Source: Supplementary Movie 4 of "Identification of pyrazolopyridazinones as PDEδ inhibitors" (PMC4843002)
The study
The authors compare two small molecules, Deltarasin and Deltazinone 1, designed to bind the prenyl-binding pocket of PDEδ, a protein that helps keep Ras proteins at the plasma membrane. They test both compounds, and PDEδ knockdown, in a panel of human pancreatic cancer cell lines.

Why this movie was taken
It belongs to a set of six long-term live-cell movies (two cell lines, each with DMSO, Deltarasin or Deltazinone 1) made to accompany impedance-based growth measurements. This one films Panc-Tu-I, a human pancreatic ductal adenocarcinoma line with a KRas G12V mutation, classed in earlier work as dependent on oncogenic KRas. Deltarasin (5 μM) was added immediately before the movie began. It is a single grey-scale panel that looks like transmitted light; the exact imaging mode is not stated and no fluorescent marker is mentioned. The clock at top left runs from 00:00 to 71:00, read as hours:minutes, over 72 frames, so about one frame per hour. No scale is given.

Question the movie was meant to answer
What happens to the number, shape and behaviour of Panc-Tu-I cells over about three days in 5 μM Deltarasin, and when do any changes appear?

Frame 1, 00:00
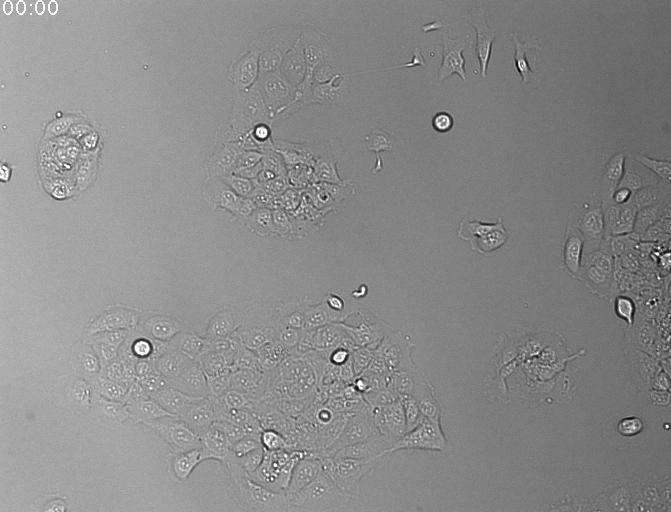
Panc-Tu-I cells are pancreatic carcinoma cells that keep an epithelial habit: here most sit in flat, cohesive islands with thin lamellae spreading onto bare substrate at the rim, while a few elongated or stellate cells live alone between them. Their KRas G12V is locked largely in the GTP-bound state, but it is thought to signal productively mainly from the plasma membrane. From other work, PDEδ binds Ras's farnesyl tail, shields it from internal membranes and releases it for trapping at the recycling endosome and return to the cell surface. Deltarasin occupies that prenyl pocket, so KRas should leak onto endomembranes and growth and survival signalling should fall. PDEδ also carries many other prenylated proteins, and 5 μM Deltarasin has off-target effects (it disturbs the UNC119A-Src pair in cells, PMC11181323), so a response alone would not prove Ras dependence.

At time zero the drug has barely had time to act, so this is effectively the baseline. Most cells are well spread, with clear nuclei and prominent nucleoli, as expected of biosynthetically active cells, and one very large cell in the biggest island appears to hold several nuclei or a lobed one. Scattered rounded, refractile cells are probably mitotic or loosely attached; some granular, shrunken ones may already be dying. Ample free space remains, so crowding should not limit early growth.

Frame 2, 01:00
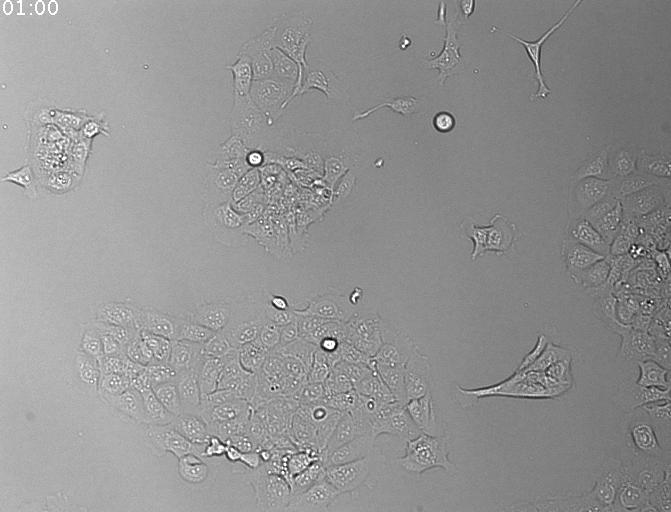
One hour into Deltarasin, the cells still move, spread and probably divide, so no general toxic collapse has occurred. The rounded cell in the left lobe of the largest island has been replaced by what look like two flattened, closely apposed cells, best explained by a mitosis finishing and its daughters re-adhering. It was probably mitotic rather than dying, and had entered division before much drug effect could build up. A compact, refractile cell beside the small left-hand island has also flattened into a wedge.

Islands stay cohesive while their edges remodel. The small island's smooth rim becomes angular and partly concave, and the isolated group at lower right pulls into a taut triangle with a long extension, suggesting actomyosin tension between a few adhesion sites. Single cells shift and lengthen. This could be ordinary motility or an early drug response; only the DMSO movie could separate them. Bright, compact bodies at the largest island's lower edge may be rounding or dying cells, but remain local.

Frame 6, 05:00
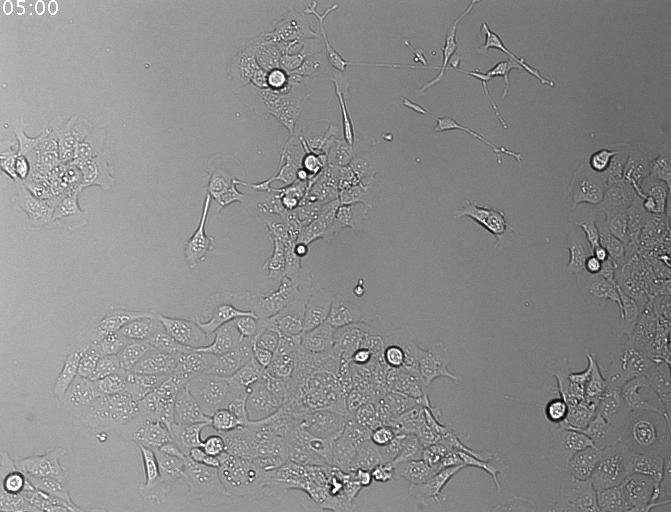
Panc-Tu-I cells remain attached, motile and dividing five hours into Deltarasin, with no obvious net cell loss, but their cohesion loosens locally. The middle island breaks from a compact sheet into strands and gaps, with one cell trailing from its side on a long tether, while cells reach toward the largest island. Solitary cells at upper right become thin spindles with very long processes, probably because their bodies move or contract faster than their rear adhesions release. The largest island stays mostly epithelial, though its edge grows pointed extensions. The taut triangular group ends beside the right-hand island, so its extension was transient. Untreated Panc-Tu-I islands in the companion DMSO movie also open gaps and reshape at this stage, so this need not be a drug effect.

Mitosis is visible: at 04:00 rounded cells in the upper cluster and the middle island carry dense central bars, like aligned or separating chromosomes. A rounded cell on the triangular group stays round from 03:00 to 05:00, which could mean slow mitosis or weakening adhesion. A few cells die early. At 02:00 a rounded cell at the middle island's upper rim gives way to a clump of bright fragments, and a string of bright blebs lies beside the place of a lone upper-right sphere. This looks like apoptosis, so soon after dosing probably background turnover. Most bright bodies on the largest island's lower edge disappear by 03:00 before others appear.

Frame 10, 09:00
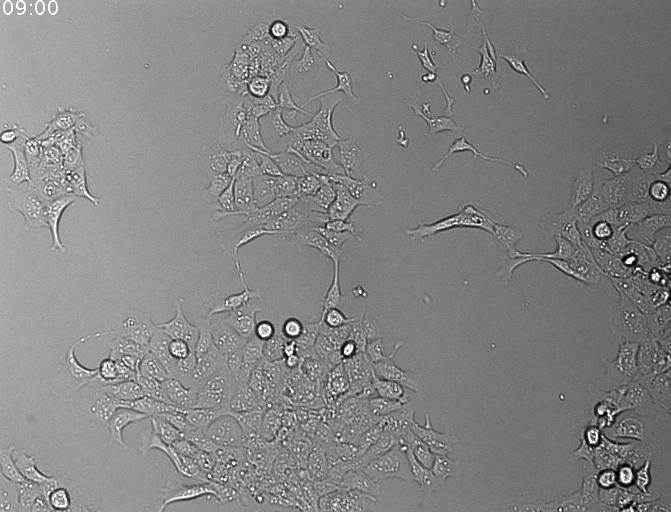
Panc-Tu-I cells are still dividing and re-forming contacts nine hours into Deltarasin, so neither growth nor adhesion has failed across the population. At the largest island's left rim, a rounded cell at 07:00 is replaced by a close rounded pair at 08:00, best read as a completed division; a similar pair appears in the upper cluster at 06:00. The middle island knits back into a sheet joined to the upper cluster, so the loosening noted at 05:00 was largely reversible. Between 08:00 and 09:00 it draws away from the largest island, leaving two stretched cellular bridges, probably where contacts or adhesions outlast contractile pull. A lone cell meanwhile elongates and links with the right-hand island.

The lower-right group differs: several cells round up by 06:00, and rounded cells persist there, with irregular bright material at 09:00. Some may be mitotic, but lasting clustered rounding suggests weakened adhesion, delayed mitosis or early death. Small bright bodies among the now shorter solitary spindles may be cell fragments. Drug causation remains unproven.

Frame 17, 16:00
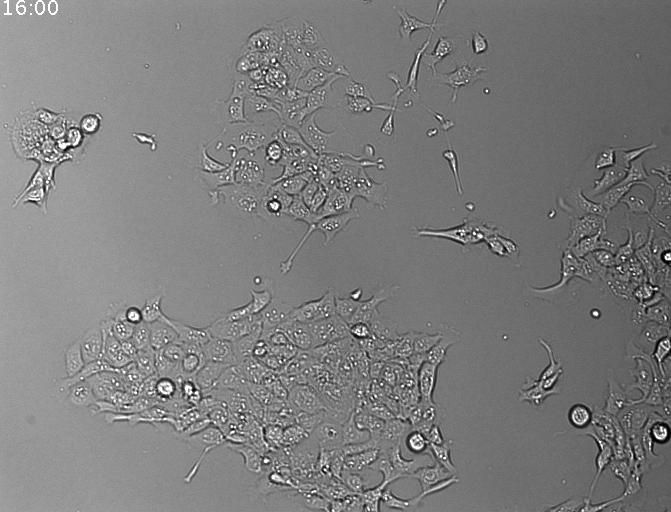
Panc-Tu-I cells are still highly motile sixteen hours into Deltarasin, with no clear net loss of cells, but one island has begun to contract. The small left island covers about a third less substrate at 16:00 than at 10:00: a first rounded cell sits on its rim at 13:00, two or three by 14:00-15:00, and the rest draws into a thick patch on a narrow stalk. Rounding alone could be division, but steady loss of spread area suggests adhesion is weakening. Across the field, spread area stops rising at about 12:00 and dips, whereas in the companion DMSO movie it keeps growing.

In the lower-right group, most of the clustered rounded cells are gone by 11:00 as neighbours spread and stretch outward, so weakened adhesion or early death is less likely there than mitosis or transient rounding. Untreated cells also round in clusters and flatten again. Two stellate cells leave that group by 12:00; three compact bodies occupy their place at 14:00 and re-spread as slender cells by 15:00, which fits one division plus brief rounding. A nearby flat cell draws in from 14:00 and is a smooth sphere by 16:00, probably entering mitosis.

The middle island's bridges are gone by 10:00. It parts from the upper cluster by 12:00, then reconnects, so its contacts remain dynamic. The largest island stays cohesive and spread.

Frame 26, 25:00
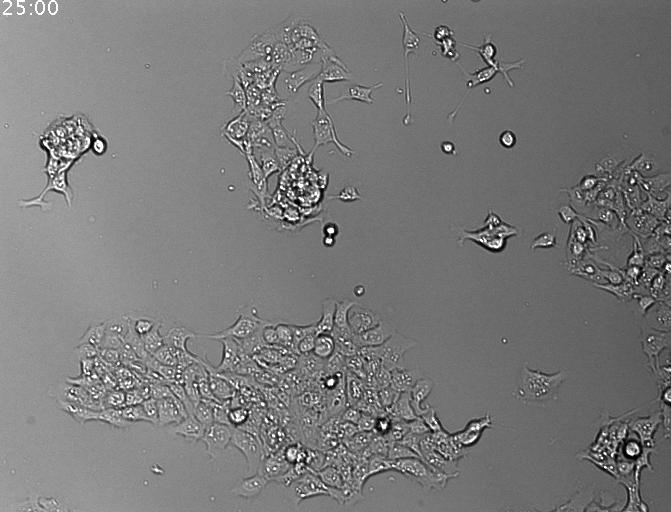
Panc-Tu-I cells in two islands now lose their flat, spread form, the clearest sustained change so far under Deltarasin. The small left island completes its contraction into a dense, refractile ball by 20:00. From 19:00, rounded cells gather along the middle island's lower right rim, and by 25:00 that end is a compact mound while the remainder thins to a curved band. The mound's long basal process is gone by 21:00. Actomyosin tension has probably overtaken substrate adhesion while cell-cell contacts hold.

The largest island remains spread, yet single cells within it appear to die: bright fragment clusters appear at two places by 18:00 and another at 23:00, and each is followed by a dense, dark-rimmed body that stays put. That sequence resembles apoptosis, though no death marker confirms it. So the response is uneven: contraction in small islands, scattered death within the intact sheet.

Migration continues: a lone cell between the left and middle islands reaches the middle island with a long process by 19:00; at 20:00 its body has left the open gap, probably to join that island, and a straight thread spans the gap.

The 16:00 sphere stays round until at least 20:00. It and its three slender neighbours appear to be four cells both before and after, and one flat granular cell lies there at 23:00, so no division is evident; mitotic slippage or transient rounding fits best. Another sphere, probably the same lower-right cell, persists throughout, consistent with mitotic arrest or death.

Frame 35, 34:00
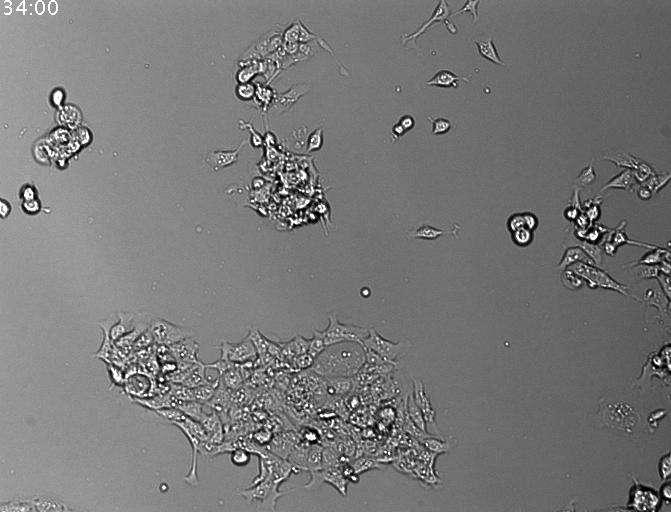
Panc-Tu-I islands are now breaking up, so the contraction seen by 25:00 has spread to more of the population; the field's spread area falls by about a fifth over these nine hours. The small left island stretches its last basal process, then loses it by 30:00, leaving a separate clump behind; by 34:00 it is a loose cluster of rounded cells, some pale and swollen, which probably marks failing adhesion and early death. The middle island pulls away from the upper cluster between 32:00 and 34:00, leaving a granular mound held by one thin thread. The right-hand island opens into strands by 30:00, then into separate clumps, while much of the lower-right group comes apart.

Rounding is not always terminal: an upper-right sphere spreads into a spindle by 26:00, and solitary cells keep migrating. The lower-right sphere persists until at least 32:00, favouring arrest or death over slow mitosis.

The largest island stays attached, but its rim becomes concave and spiked, suggesting tension. A smooth oval inside it is more likely a very thin giant cell than a gap, because a pair of bright, nucleolus-like dots stays inside it from 29:00 to 34:00 as it stretches. The timing fits cumulative drug stress, though this movie alone cannot assign the cause.

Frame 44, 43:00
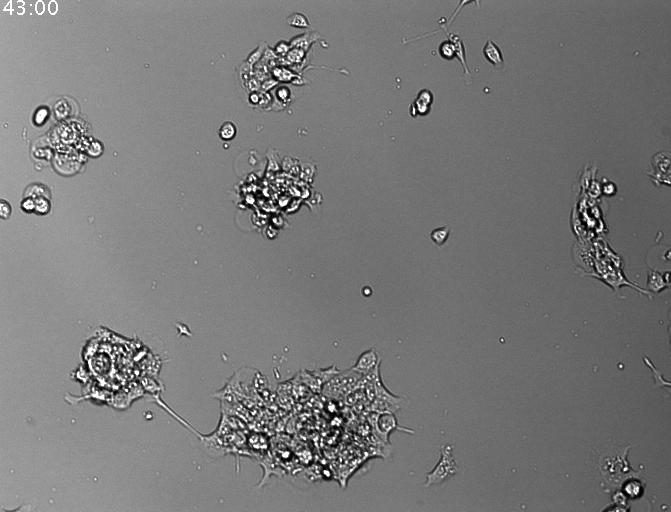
The largest Panc-Tu-I island now contracts and tears, so the collapse reaches the sheet that had held out longest. Its narrow waist thins until 38:00, then a hole opens by 39:00 between two cellular bridges; the upper one frays to a pale membrane arc at 40:00 and is gone by 41:00, leaving the lower as a thin strand, taut at 43:00. The left lobe rounds into a mound while the larger part draws inward. Contractile pull has probably exceeded weakened substrate adhesion and local cell-cell contacts. The pale oval, probably a very thin giant cell, shrinks as its neighbours close in and is no longer distinct by 42:00.

Pale balloon-like swellings enlarge in the small left island and appear around the middle mound, suggesting failing membranes and late death, although no viability marker confirms it. Several solitary cells shorten or round.

Rounding still does not always mean death: the three-cell cluster near the right-hand island stretches by 37:00, touches that island at 40:00 and probably merges with it by 41:00. The separate clumps noted there at 34:00 have largely consolidated into a compact strip.

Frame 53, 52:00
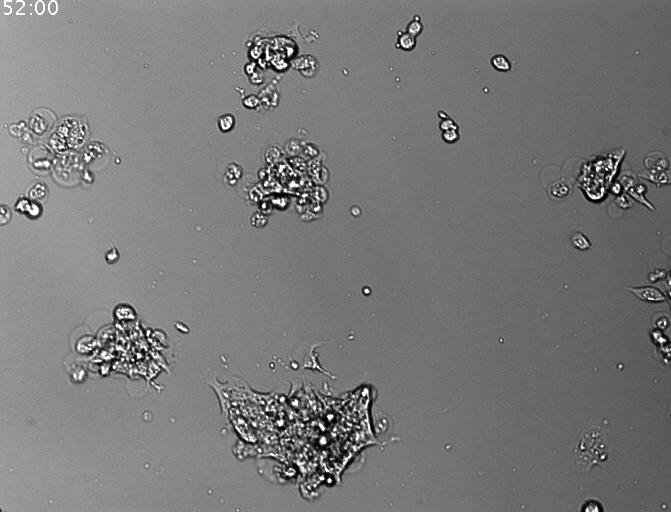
Rounding and detachment now dominate in most Panc-Tu-I islands, and death has probably spread. The last bridge between the torn halves of the largest island is bent rather than straight at 44:00, so it has lost tension, and is gone by 46:00. The freed left mound then sheds rounded cells and swollen, pale bodies along its rim. The larger part stays attached but shrinks, its right edge pulled into a taut concave arc by 48:00, as contractile load falls on fewer anchor points; pale swellings reach its lower rim by 52:00.

The upper cluster, still partly spread at 43:00, becomes compact clumps, and the right-hand strip shortens into a dense knot ringed by balloon-like swellings. Two upper-right cells withdraw their processes by 46:00 and stay round, favouring lasting adhesion loss over mitosis.

Some cells remain motile: a stellate cell beside the largest island, probably one individual, travels around its right edge to its upper rim. No division is clear. DMSO is still needed to assign cause.

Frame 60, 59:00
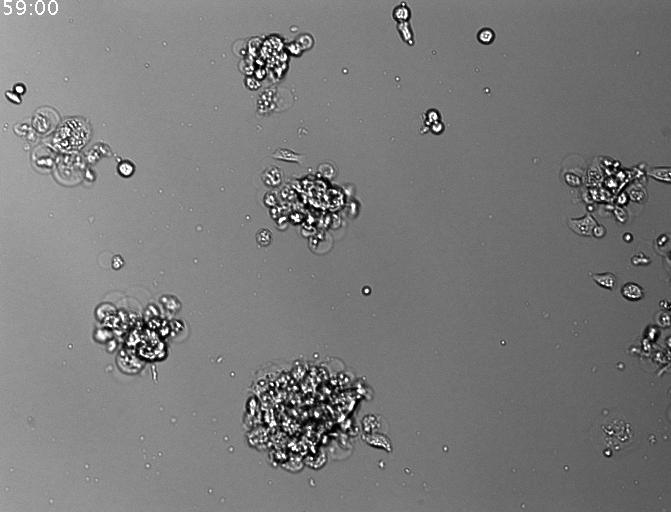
The last flat stronghold of Panc-Tu-I cells now collapses: the largest island loses most of its substrate anchorage and becomes a mound. Its pointed left extensions withdraw by 53:00 and its taut right edge shortens after 56:00, though a brief taut band survives there at 59:00; a thin left apron persists to 57:00, and by 59:00 the margin is mostly rounded, loosely packed cells. Contraction probably pulled the remaining adhesions free, while cell-cell contacts still hold many cells together. The torn-off left lobe tightens and sheds more swollen bodies.

Death looks advanced elsewhere. Most swollen cells of the small left island barely change, as expected of inert, membrane-failed cells.

A minority still adheres and migrates. A very flat, granular cell at lower right keeps its thin lamella around a granule-filled centre and shifts position, so it is probably alive, if stressed. A stellate cell travels above the largest island until 56:00; a similar spindle then appears along its rim. Another cell leaves the middle mound by 57:00 and elongates by 59:00, and spread cells emerge beside the right-hand knot, so rounded clumps still contain viable cells. No division is clear.

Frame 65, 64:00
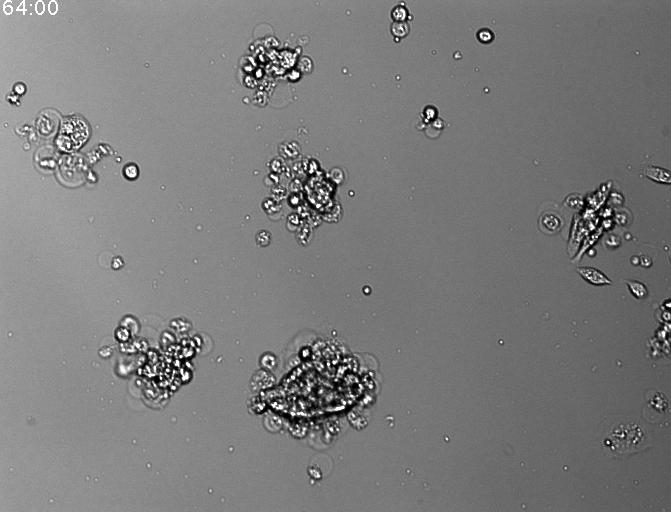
Death and contraction continue, but surviving Panc-Tu-I cells still generate force inside some clumps. Between 62:00 and 64:00 the largest mound draws into a dense, lens-shaped core with a taut lower edge, while rounded and swollen cells collect around it. Probably viable, actomyosin-rich cells are still coupled there and push out or leave behind dying neighbours; the loosening at 59:00 was therefore not a final loss of tension.

The right-hand knot shows survival most clearly. Its neighbouring cells lengthen by 60:00, and between 63:00 and 64:00 the knot itself stretches into parallel, spindle-like strands, so some cells retain substrate adhesion. Recovery elsewhere is short-lived: the spindle above the middle mound draws in at 62:00, with only rounded cells there from 63:00.

Two small rounded doublets remain at upper right, and one cell of each turns from refractile to pale by 64:00; in the lower doublet a clear balloon surrounds the shrunken body from 63:00, consistent with membrane failure, while the partner cells stay refractile. Death therefore comes cell by cell rather than to both partners together. No division is clear.

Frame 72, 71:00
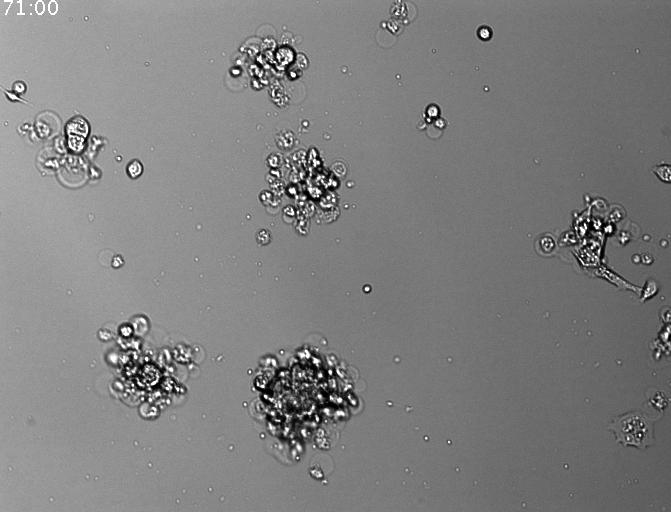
Panc-Tu-I cells in the largest mound lose the tension they still held at 64:00: its taut lower edge survives at 65:00 but breaks up by 66:00, and its left point rounds off by 70:00, leaving loosely packed cells. Residual adhesions or the contractile core have probably failed. The torn-off left lobe shifts and turns, suggesting weak anchorage. In the upper of the two upper-right doublets one cell balloons by 66:00 and its partner by 69:00, consistent with spreading membrane failure; the other doublet still has a refractile cell at 71:00.

Survivors persist. The right-hand knot takes in a spread neighbour at 65:00-66:00, holds a spike through 69:00, then sends a long process to another cell by 70:00. Beside the small left island, a sphere that had stayed round flattens and turns angular from 69:00. Within that island, a granular body regains a sharp, refractile edge and compacts into a smooth, two-part oval; a tight pair or late division is possible, so not everything there was inert. The flat lower-right cell still has a clear, spiked margin.

Overall, contraction began in one island around 13–16 h and was unmistakable in two by 25 h, with break-up by 34 h and widespread probable death by 52 h, leaving a motile minority. The untreated cells of the companion DMSO movie kept growing, so the drug is the likely cause; PDEδ or KRas as the route is not shown.

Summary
Panc-Tu-I cells hold their islands flat by balancing actomyosin pull against substrate and cell-cell adhesions. From other work, PDEδ helps return farnesylated KRas to the plasma membrane, and Deltarasin blocks its prenyl pocket; this unlabelled movie shows neither KRas location nor signalling. Through about 12 h the cells spread, migrated, remade contacts and divided (mitotic figures at 04:00, a probable completed division at 08:00), while a few fragmented. The area they covered rose from about 33% of the field to 44% at 12:00, then fell steadily. The small left island shrank from 13–16 h and balled up by 20:00; part of the middle island mounded by 25:00, so contraction had probably begun to outpull adhesion. Scattered cells fragmented inside the still-flat largest island from 18:00. By 34:00 several islands were breaking up and pale swollen cells appeared. The largest island tore between 39:00 and 46:00. By 52:00 rounding, detachment and ballooning dominated, consistent with widespread death, and spread area then levelled near 18%. The largest remnant tightened again at 64:00, then slackened into loose, rounded cells by 71:00. A minority, notably in the right-hand knot, still adhered and extended processes.

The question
Shape and behaviour change clearly: flat, motile islands (00:00, 09:00) become contracted and fragmented (34:00), then mounds with ballooned cells (52:00, 71:00). Change starts in one island at about 13–16 h and is widespread by 25–34 h, not immediate. Number is less certain: early divisions suggest initial growth, whereas fewer spread cells and no clear division in the later hours suggest growth stops and viable cells decline. Piled-up cells cannot be counted, and one field may lose cells by migration or detachment. Death is inferred from shape alone; in another KRas-mutant line, A549 lung cells, 5 μM Deltarasin for 24 h caused apoptosis (PMC5833846).

The companion movies support a drug effect. Panc-Tu-I cells in DMSO grew from about 18% to 64% cover, with only passing rounding. In 10 μM Deltazinone 1 cover rose until about 20 h, then fell from 34% to 18% as islands drew in slowly but mostly held together. PANC-1 cells in 5 μM Deltarasin kept growing, from about 19% to 68%, so the dose is not simply toxic to every cell. Each is one field, and none shows that PDEδ or KRas is the route; that needs the knockdown.

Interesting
1. The small left island collapsed by 20:00, whereas the largest held until about 38:00. Larger sheets may share load across more adhesions or survival contacts. The order is clear, the cause a guess from few islands. Patterned islands of defined size, with traction-force imaging and mild myosin inhibition, would test it.

2. Cells seem to die in two forms: early ones break into bright fragments and condense (from 18:00 in the largest island), later ones develop pale, balloon-like swellings, including the upper-right doublets from 63:00. This suggests apoptosis first, then lytic death or necrosis following apoptosis. The shapes are clear, the pathways unknown. Annexin V, a caspase reporter and a membrane-impermeant dye, with caspase or necroptosis inhibitors, could separate these.

3. Rounding was sometimes reversible: the three-cell cluster rounded at 34:00 stretched by 37:00, the right-hand knot re-extended after 63:00, and a sphere beside the left island flattened at 69:00. One cell round from 16:00 to at least 20:00 probably flattened without dividing, and a flat granular cell remained at 71:00. Some cells may tolerate the drug or depend less on KRas. Survival to 71:00 is fairly sure, tolerance speculative. Lineage tracking with an ERK reporter, then washout, regrowth and rechallenge, would distinguish stable resistance from temporary survival.

